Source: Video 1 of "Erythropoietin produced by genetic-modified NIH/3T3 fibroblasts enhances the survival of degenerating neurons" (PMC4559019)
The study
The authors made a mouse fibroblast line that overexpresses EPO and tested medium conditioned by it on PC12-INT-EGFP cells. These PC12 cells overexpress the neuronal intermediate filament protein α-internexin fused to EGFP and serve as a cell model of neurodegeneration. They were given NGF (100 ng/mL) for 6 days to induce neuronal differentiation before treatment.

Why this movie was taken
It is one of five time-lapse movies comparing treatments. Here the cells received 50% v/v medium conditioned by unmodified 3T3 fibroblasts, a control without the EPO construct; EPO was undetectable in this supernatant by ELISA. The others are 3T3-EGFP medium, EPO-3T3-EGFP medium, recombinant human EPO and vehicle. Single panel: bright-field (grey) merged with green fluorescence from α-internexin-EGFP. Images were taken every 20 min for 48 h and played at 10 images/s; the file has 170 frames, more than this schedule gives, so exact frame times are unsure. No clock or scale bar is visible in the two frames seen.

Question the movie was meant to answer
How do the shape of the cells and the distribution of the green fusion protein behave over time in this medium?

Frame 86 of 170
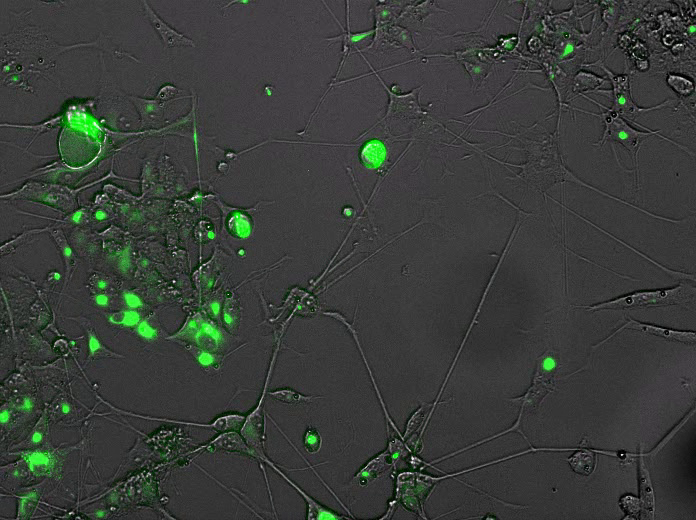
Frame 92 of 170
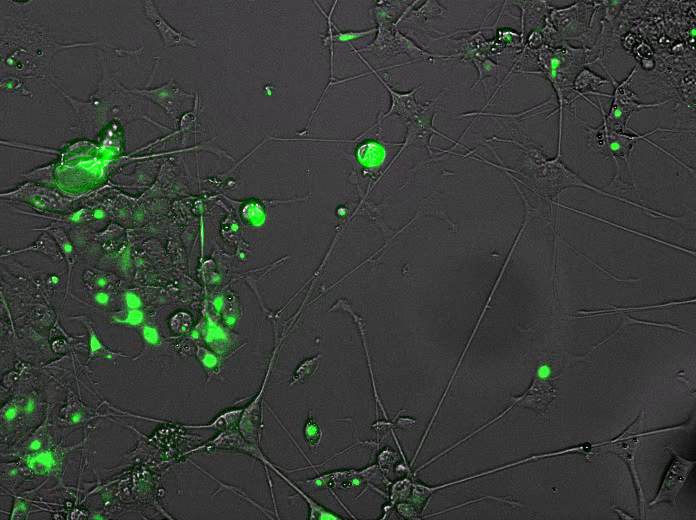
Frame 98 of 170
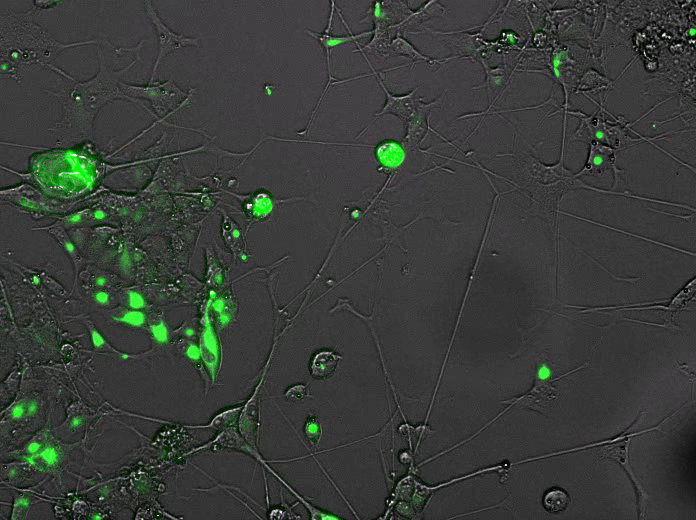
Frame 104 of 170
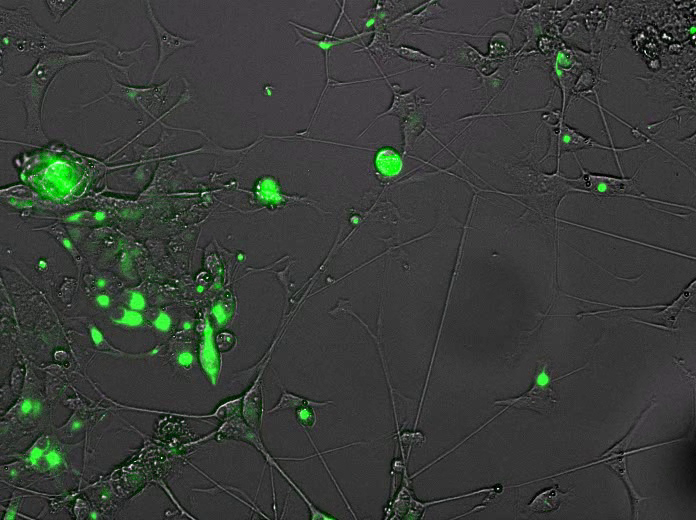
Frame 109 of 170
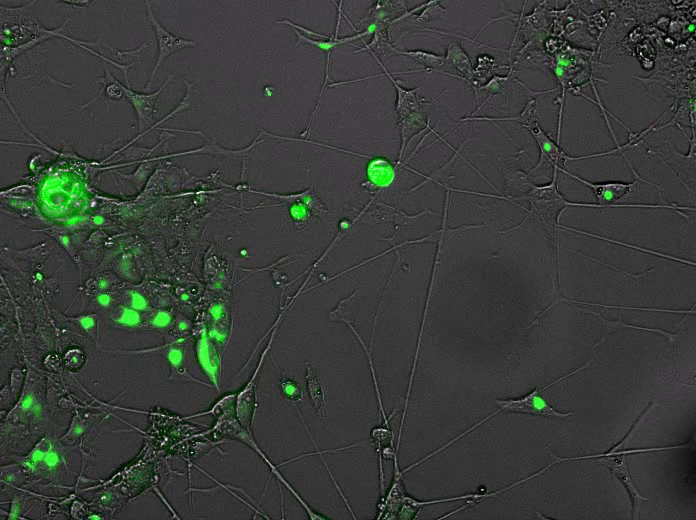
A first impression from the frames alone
Filament mass is pushed into caps, partitions and septa by swelling compartments while the cell outline survives. Seen: a smooth, weakly labelled compartment displaces dense label into a polar cap (78-87). The cell then becomes a compact oval (97-98) and contracts and blebs (104-107). It later forms Y-shaped partitions between round spaces (114-131) and widens into a paler body with a single septum (155-167). The outline is smooth again at frame 170. Known: blebbing and vacuole swelling can each exclude filaments from part of a cell. Inference: the α-internexin mass is deformable and is reshaped from inside. It may act as a cage that delays rupture. The repeated loss and recovery of shape does not look like simple necrotic swelling. The background does not mention it.

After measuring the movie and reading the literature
Swelling compartments reshape filament mass in one cell
In one filament-overloaded neuron-like cell, fluid-looking compartments open, collapse and open again, pushing the fluorescent filament protein into caps and thin walls, with no sudden loss of fluorescence of the kind seen when two cells in other movies ruptured; what the compartments are was not tested.

Three things could not be tested: what the compartments are, whether the membrane is fully intact, and whether filaments protect the cell. The observation itself stands, in one cell.

PC12 cells overloaded with α-internexin often hold it as a compact mass. In the 3T3-medium control movie one cell shows that mass being rearranged from within. After rounding up (frames 58-63), a smooth space inflates and pushes the bright material into a cap (74-91). Several spaces follow with curved bright walls (90-97), then collapse to dense blebbing cytoplasm (99-108). New spaces open and leave Y-shaped and polygonal septa (114-141); these appear to merge into two chambers with loose particles and one septum (145-167).

The dense fraction falls, recovers and falls again: 0.32, 0.17, about 0.4, 0.04. Two measurements narrow this. Area rises nearly steadily, from about 1,600 to 6,400 px, so cell size does not cycle. Absolute dense area rises through the first swelling (327 to 646 px) and falls only in the second (884 to 421, then 710 at frame 170), so the first cycle is displacement rather than thinning.

Artefact is unlikely: no repeated frames, and a rounded neighbour keeps its area for 84 frames without compartments.

The best reading is macrovacuolation with passive displacement (about 60%). One of four other movies has a comparable cell. In S4 three round spaces grow beside the green mass in a spread cell (76-115). It collapses at 116 and ruptures at 135-136. Two of two measured lytic deaths (S4, S5) show abrupt loss of green. The S1 cell shows none through frame 170, though its signal dips about 20% at frame 126 and recovers. Small leaks are not excluded.

Two rivals remain. The first compartment, which holds dilute green, could be a bleb. And a flat cell with its own nucleus overlaps the bright body at 63-86, so engulfment could contribute; this cannot be settled without z-stacks.

The cage that delays rupture is not supported: no cell with less filament is compared, and the only other vacuolated cell ruptured. One cell per movie allows no statement about treatment.

The source text, legends and figures 3-4 do not describe this; Figure S3's images could not be seen. The nearest opened paper, a review of methuosis, covers vacuolation and rupture, including after NGF-TrkA activation; vacuole coalescence with survival is also known. What remains is a live view, in two cells, of α-internexin being displaced and partitioned by swelling compartments: a new case of a known kind. A fluid tracer, membrane dye and z-stacks would decide it.

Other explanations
1. Large hyaline (oncotic) blebs, about 18% as the whole account. For: figure-of-eight form at 90-91, dilute green in the compartment (34-47), clear bleb in S5. Against: septa at 114-141 lie inside one outline; S4 spaces are inside a spread cell. May be right for frames 78-91 alone.
2. Cell-in-cell or overlapping cells, about 16%. For: flat cell with its own nucleus around the body at 63-86, so the first reader's refuting condition is partly met early. Against: that cell is not clearly seen around the body after about 92, while partitioning continues; S4 shows no obvious partner. Without z-stacks it is not excluded.
3. Slow swelling of a dead cell, about 5%. For: nearly steady area growth, pale end state, mobile particles. Against: spaces collapse and re-form at 99-114; green retained; 1 of 1 comparison rounded cell does not swell.
4. Imaging artefact, under 1%.

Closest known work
Nearest opened: PMC4329815 (passages), review of macropinosome vacuolation and rupture (methuosis), citing Li 2010 on NGF-stimulated TrkA medulloblastoma cells with extreme vacuolization. Same: large vacuoles, NGF setting, rupture. Differs: other cells, no filament label in what I read. Left as new: live view of an α-internexin mass being displaced and partitioned, in 2 cells.
- PMC11542918 (opened, passages): vacuoles coalesce to a giant one that aids survival of detached MCF-10A cells. Differs: actin depolymerised; no intermediate-filament partitioning in the passages returned.
- PMC5342458 (opened, passages): review; vacuolization can be transient or irreversible.
- PMC3282651, PMC3428284 (opened, passages): peripherin or α-internexin overexpressing PC12 cells, swollen organelles by electron microscopy; no giant compartments in those passages.
- PMC9885066 (not opened, abstract): vimentin cages around Salmonella vacuoles.

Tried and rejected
Lamp drift, splicing, display scaling. Glare from the cap as sole source of green in the compartment. Rising integrated green as new protein (saturation, thickness, neighbours). Two rounds of thinning of the mass: rejected for the first round, since absolute dense area rose from 327 to 646 px over frames 60-90. Area as evidence of repeated shrinkage. Cage that delays rupture: no test, and S4 speaks against it. Treatment effect: one cell each in two movies. No systematic count of vacuolated cells was attempted.

